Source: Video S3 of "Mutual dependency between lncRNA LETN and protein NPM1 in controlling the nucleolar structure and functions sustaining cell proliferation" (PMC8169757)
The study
The authors study a human long non-coding RNA, which they name LETN, and NPM1, an abundant protein of the nucleolus, in human cancer cells. They test where the two are in the cell and what each does there.

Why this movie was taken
It is one of several extra examples of live imaging of the RNA and the protein together. HUH7 human liver cancer cells were co-transfected with three plasmids: NPM1 fused to mCherry (red), LETN carrying MS2 tags, and an MS2-GFP fusion protein that marks the tagged LETN (green). No knockdown or drug is described for this movie. Filming on a confocal microscope began 24 h after transfection. There are four panels: top left, all channels merged ("All"); top right, EGFP; bottom left, mCherry; bottom right, "TD", apparently transmitted light. The methods give one image every 15 min for up to 12.5 h; this file has 61 frames and no printed clock, so its exact timing is unsure. Scale bar 10 µm.

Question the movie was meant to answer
Where are the LETN and NPM1 signals in living cells, how does each change over time, and how do the two compare?

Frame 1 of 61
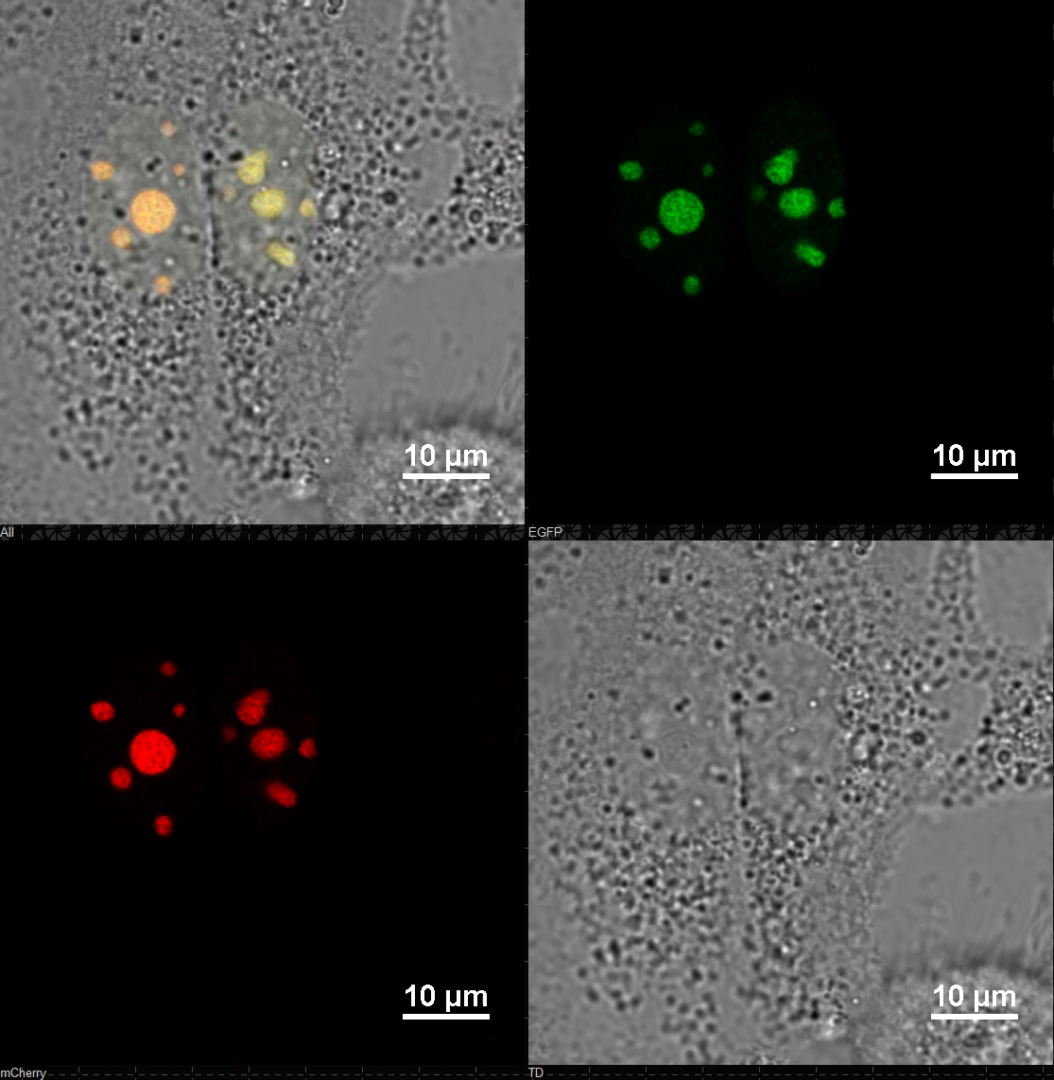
These HUH7 liver cancer cells build ribosomes in their nucleoli, condensates that form around active ribosomal DNA. In other work, NPM1 pentamers bind RNA and arginine-rich proteins through many weak contacts, forming the outer granular component where pre-ribosomal subunits mature. The experiment asks whether the lncRNA LETN shares that compartment and stays with NPM1 as nucleoli move, merge or reshape. LETN is read indirectly, through MS2-GFP bound to its tags, so free coat protein could contribute to that signal.

Two neighbouring interphase nuclei express both reporters, and LETN and NPM1 already concentrate in the same nucleoli, body for body, with only a faint nucleoplasmic haze of MS2-GFP. One nucleus holds a nearly round nucleolus about 5 µm across plus five small ones, a shape expected of a liquid-like body rounded by surface tension. The other has several irregular or lobed nucleoli, perhaps touching or partly fused. Small dim pockets within the NPM1 signal are probably the fibrillar centres and their dense shells, which NPM1 largely avoids. The rounder nucleus has more NPM1 relative to LETN, probably from unequal plasmid uptake. Granules, probably lipid droplets, crowd the cytoplasm, and a dark seam between the nuclei suggests two adjoining cells, possibly sisters.

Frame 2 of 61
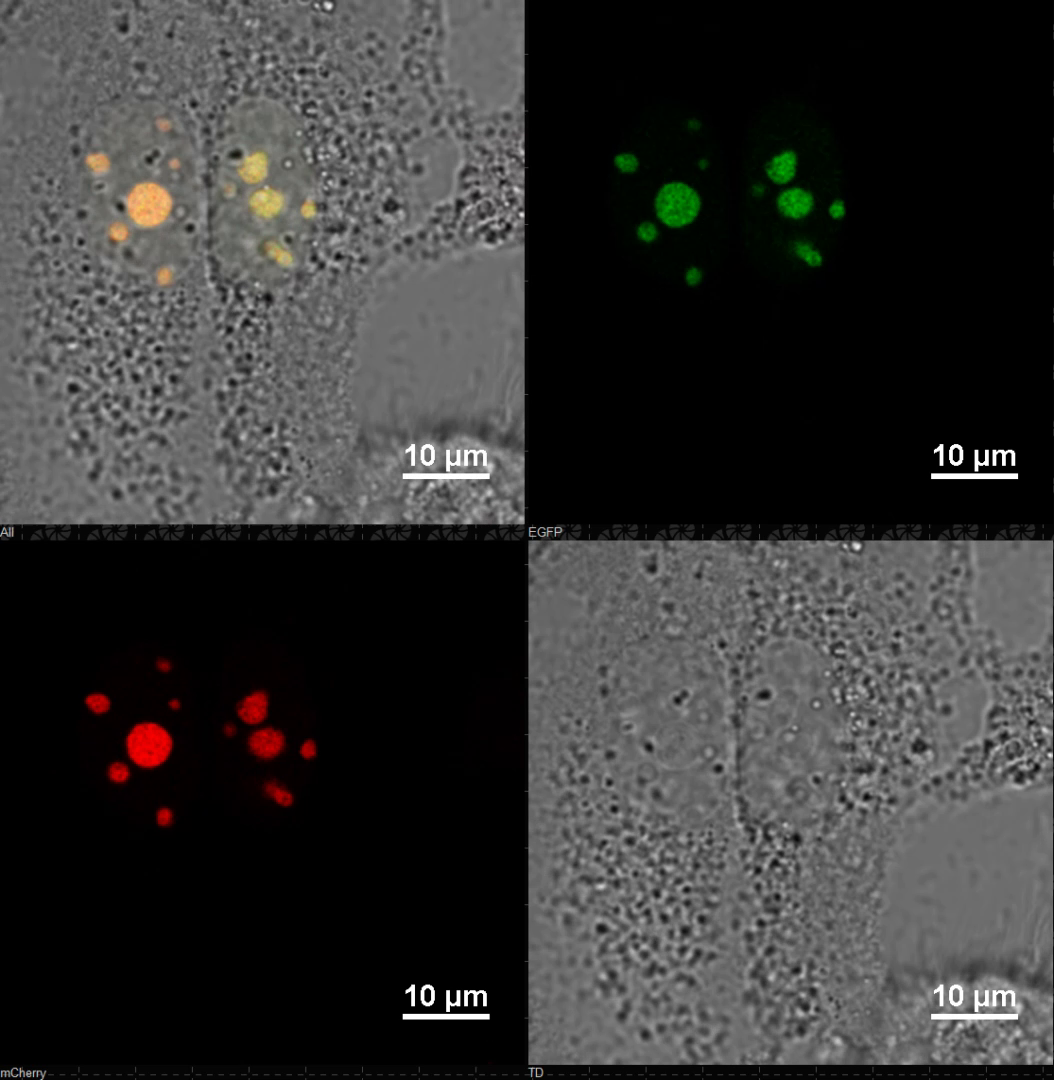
The nucleoli keep their number and their shared LETN and NPM1 content over this interval, probably about 15 min, while the cytoplasm around them reorganizes freely. Cytoplasmic granules have rearranged so much that few can be matched, as expected from motor-driven transport and jostling. The six nucleoli of the rounder-nucleolus nucleus instead shift together by less than 1 µm, nearly keeping their spacing, so the whole nucleus probably moved slightly. Other work shows that chromatin holds nucleoli in place, which would explain why neighbours have not met and fused.

In the other nucleus, the uppermost nucleolus has drawn in its side lobe and become more compact, while the lowest has narrowed, with a dimmer tail. LETN and NPM1 trace both changes alike, so they behave as parts of one body. Surface tension could be rounding the first, but rotation or a small focus shift could explain either change, so fusion is not established.

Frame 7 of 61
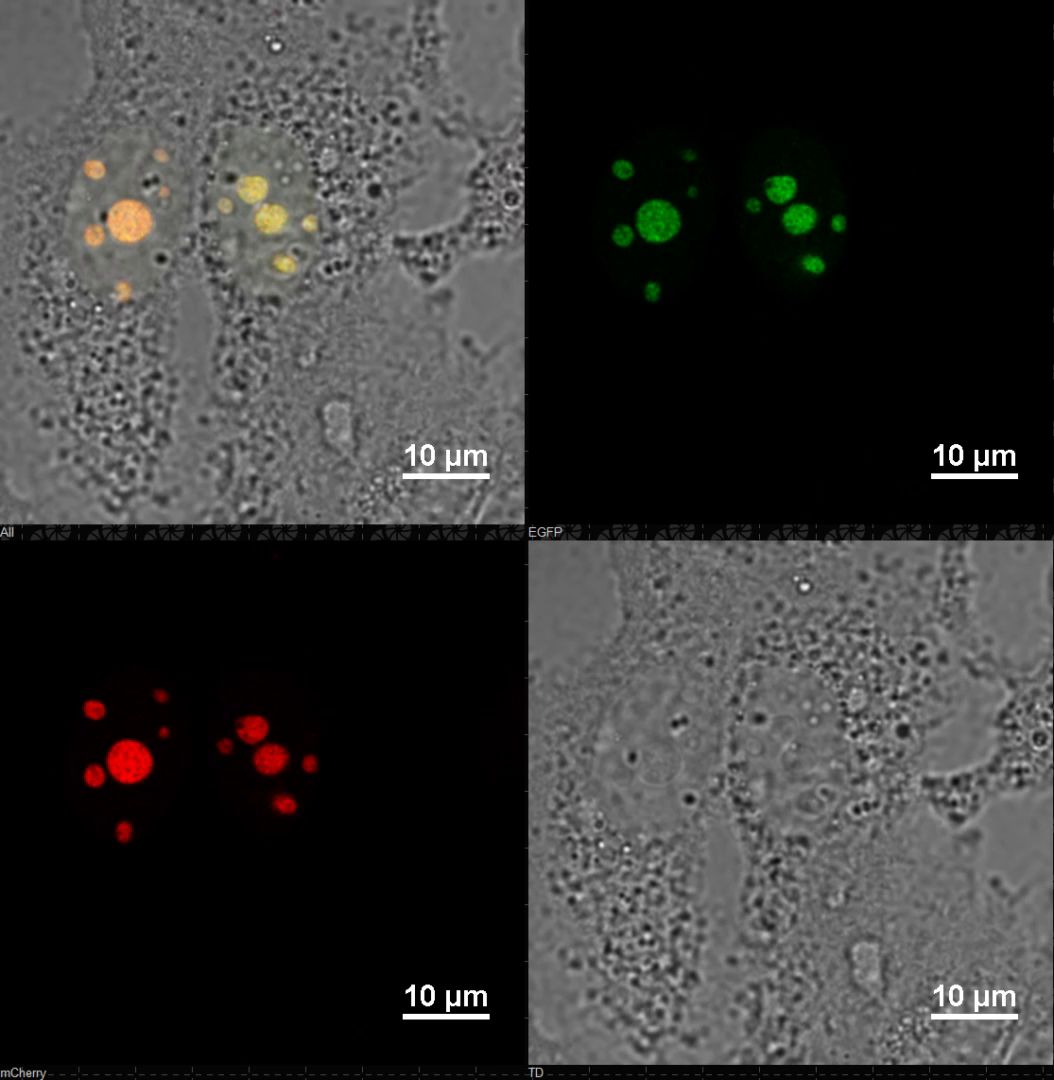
The rounder-nucleolus nucleus turns almost as a unit over about 75 min, if frames are 15 min apart: its five small nucleoli swing about 15–20° in the same direction around the large one and stay separate. This coordinated motion supports chromatin holding nucleoli in place, and cytoskeletal forces on the envelope probably drive the turn.

In the other nucleus, nucleoli remain distinct while the formerly lobed upper body and tailed lowest body stay more compact. That persistence favours relaxation under surface tension over a passing focus shift, although tilt remains possible. LETN matches NPM1 throughout, even where a dim pocket indents the upper nucleolus, suggesting that both avoid the same internal region; the two nuclei also keep their different LETN-to-NPM1 balances.

The nuclei move apart by roughly 2–2.5 µm and a granule-poor strip opens between the cell bodies, supporting two separate cells. Nearby, a cell sends out blebby protrusions, then thin cytoplasm occupies the formerly bare substrate, probably through spreading.

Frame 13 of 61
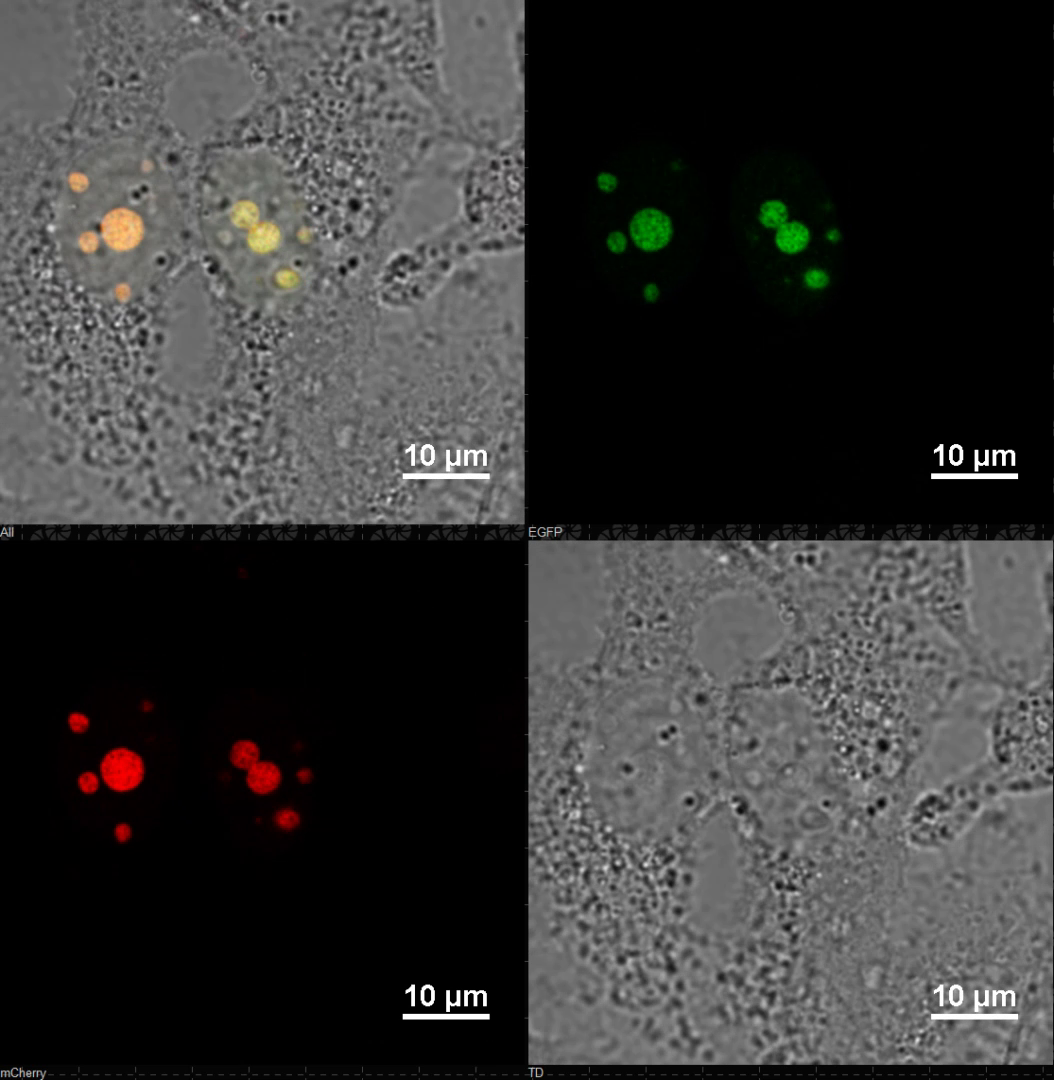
The two central nucleoli of the nucleus on the LETN-richer side come into apparent contact: their centres close from about 4 to 3.5 µm and the gap between them narrows until their rims meet. Each still keeps its own rounded outline with a waist between them, so this is contact, not completed fusion. In other work, nucleolar fusion in human cells takes hours because the chromatin-filled nucleoplasm around the bodies is so viscous (PMC6879204), and simulations suggest that the chromatin network itself hinders merging (PMC8613291). Tilt could also bring them into apparent contact.

LETN follows NPM1 through this approach. In both nuclei, a small side nucleolus fades in both signals with no neighbour close enough to absorb it, while faint new spots appear in the LETN-richer nucleus, one of them beside its lowest nucleolus. Movement through the focal plane therefore explains these losses better than dissolution. The other nucleus gives back part of its earlier turn, roughly 5–8°.

The cells now part above the nuclei as well, opening a rounded, granule-free space, yet they stay joined beside the nuclei, probably by adhesive contacts.

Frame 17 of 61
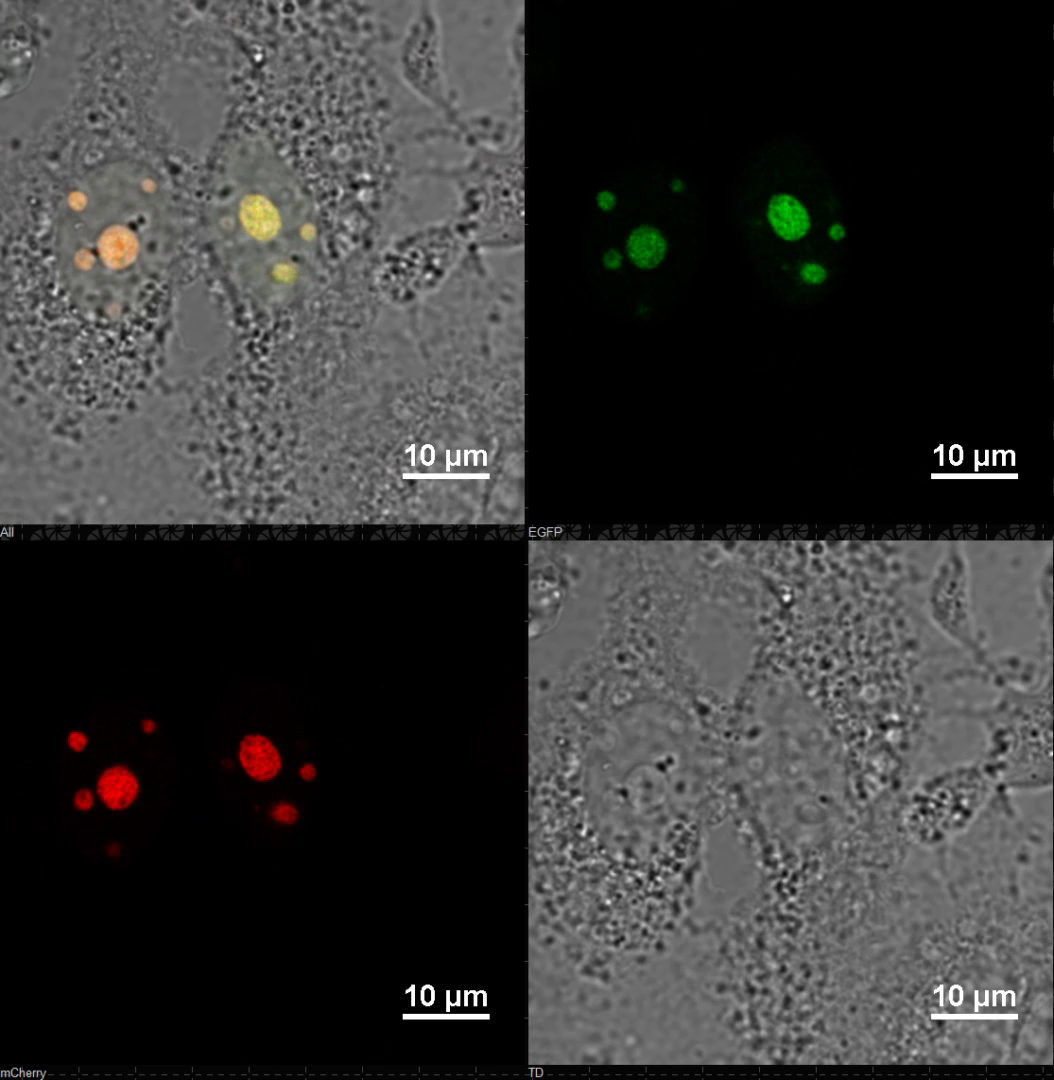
The two touching nucleoli have now fused, the first completed fusion in this movie. Their waist fills within one interval, giving a peanut shape, and the body then shortens into an oval of roughly 5.5 by 4.3 µm over the next few. Surface tension drives such rounding; in other human cells the neck is likewise visible for only minutes while rounding takes hours, paced by the viscous nucleoplasm that must flow out of the way (PMC6879204). The oval's section area, about 19 µm², matches that of the two parents combined, favouring true merging over one body sliding out of focus, though a single plane cannot establish volume.

LETN joins and rounds up with NPM1 without lagging or being expelled, so the RNA signal belongs to the merging phase. Small dim pockets persist inside, probably fibrillar centres that stay separate while the granular component mixes.

In the other nucleus, the lowest nucleolus fades in both signals and the large one's section shrinks slightly, probably as both leave their best focus. That cell also draws in its granule-filled cytoplasm below the nuclei, opening the gap there, while a bridge still joins the cells.

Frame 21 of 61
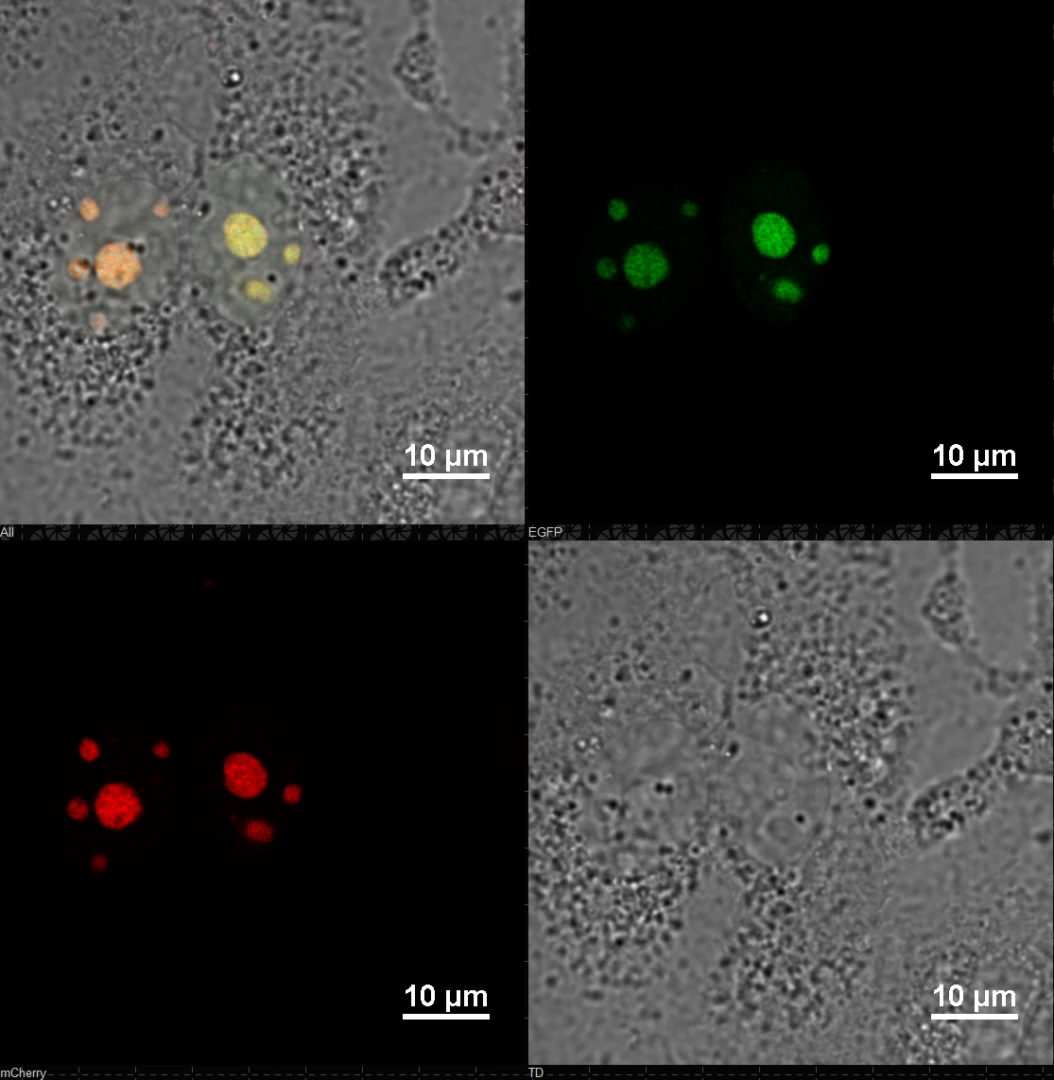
The fused nucleolus rounds a little further, but its relaxation stalls: the oval left at the last note shortens to about 5.4 by 4.6 µm within roughly one frame and then holds that shape, with no lobe or waist reappearing. This persistence supports true fusion. A slowing shape change fits surface tension working against viscous surroundings, while the remaining ovalness may mean that attached chromatin resists full rounding. LETN and NPM1 keep the same outline, with no segregation inside the product.

In the other nucleus, the lowest and the upper inner-side small nucleoli dim together in both signals, then return at the same places in the pattern, and the large nucleolus's section dips and recovers with them. Moving in and out of the focal plane explains this, not disassembly, confirming the earlier reading. Its four small nucleoli swing about 10–15° together around the large one and none fuses, even the nearest. The LETN-richer nucleus turns the same way, by roughly 10°.

The nuclei also come about 1.5–2 µm closer, and cytoplasm refills the open space above them, probably by spreading. The earlier cell separation was therefore partly reversible.

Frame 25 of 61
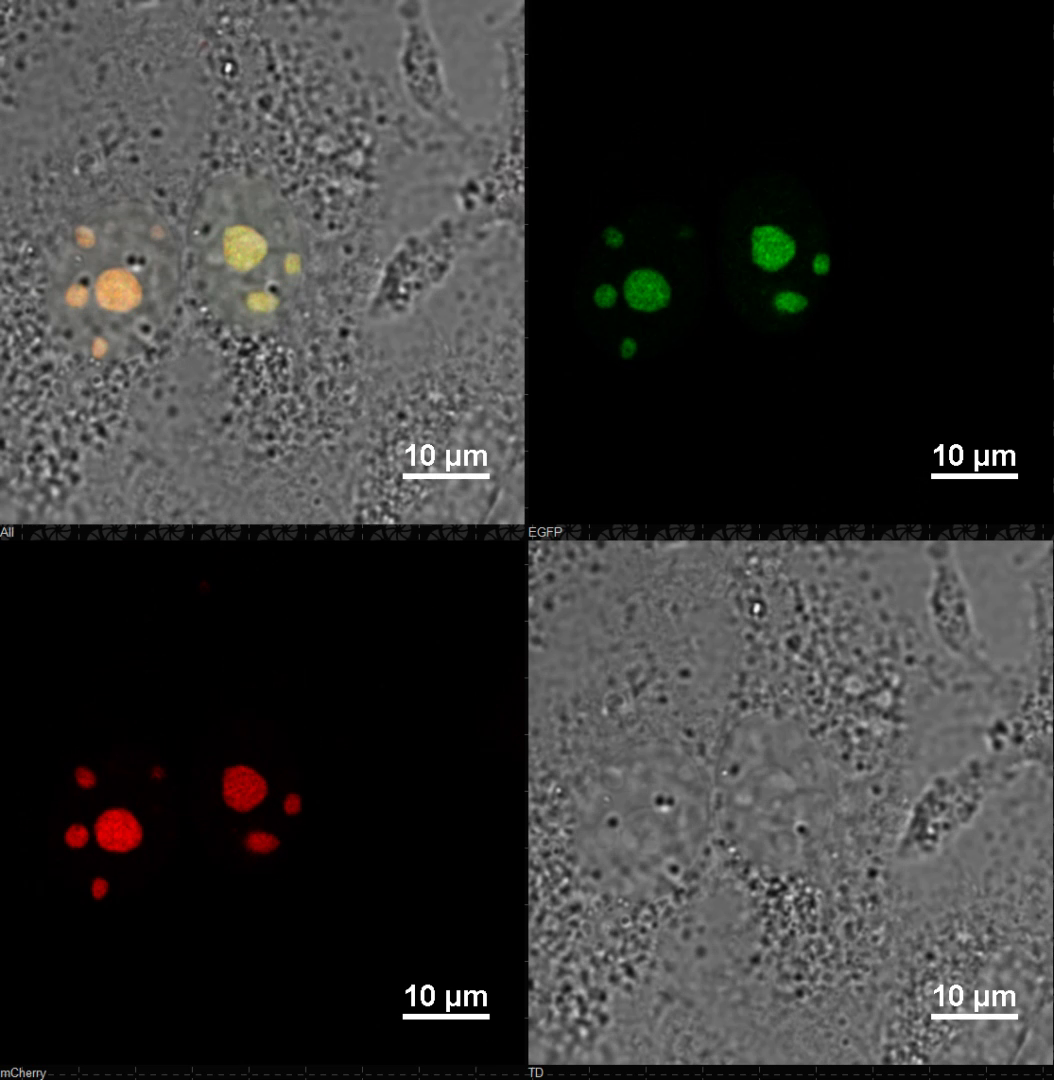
The nuclei slide past each other while chromatin keeps the nucleoli in place. The NPM1-richer nucleus carries all its nucleoli about 3 µm toward its lowest-nucleolus end, while its neighbour moves about 1.4 µm the same way. Neither turns more than about 5°, so rotation has nearly paused. Surrounding cells shift roughly 1 µm in that direction too, so drift or collective movement may account for much of the smaller move; cytoskeletal pulling probably adds the extra shift of the NPM1-richer nucleus.

In that nucleus, the lowest nucleolus almost vanishes and then returns brighter, while the upper inner-side one fades, in both signals. These opposite changes at opposite ends suggest that the nucleus is tilting through the focal plane.

The fused nucleolus stays single and becomes about as long as it is wide, roughly 5 µm, but its outline looks slightly angular, and the lowest nucleolus beside it stays stretched, about 3.8 by 2.1 µm. Surface tension is therefore not the only influence; chromatin or envelope contacts may hold these shapes. LETN follows NPM1 through every outline, with no sign of separation.

The LETN-richer cell gathers the granules below its nucleus closer to it.

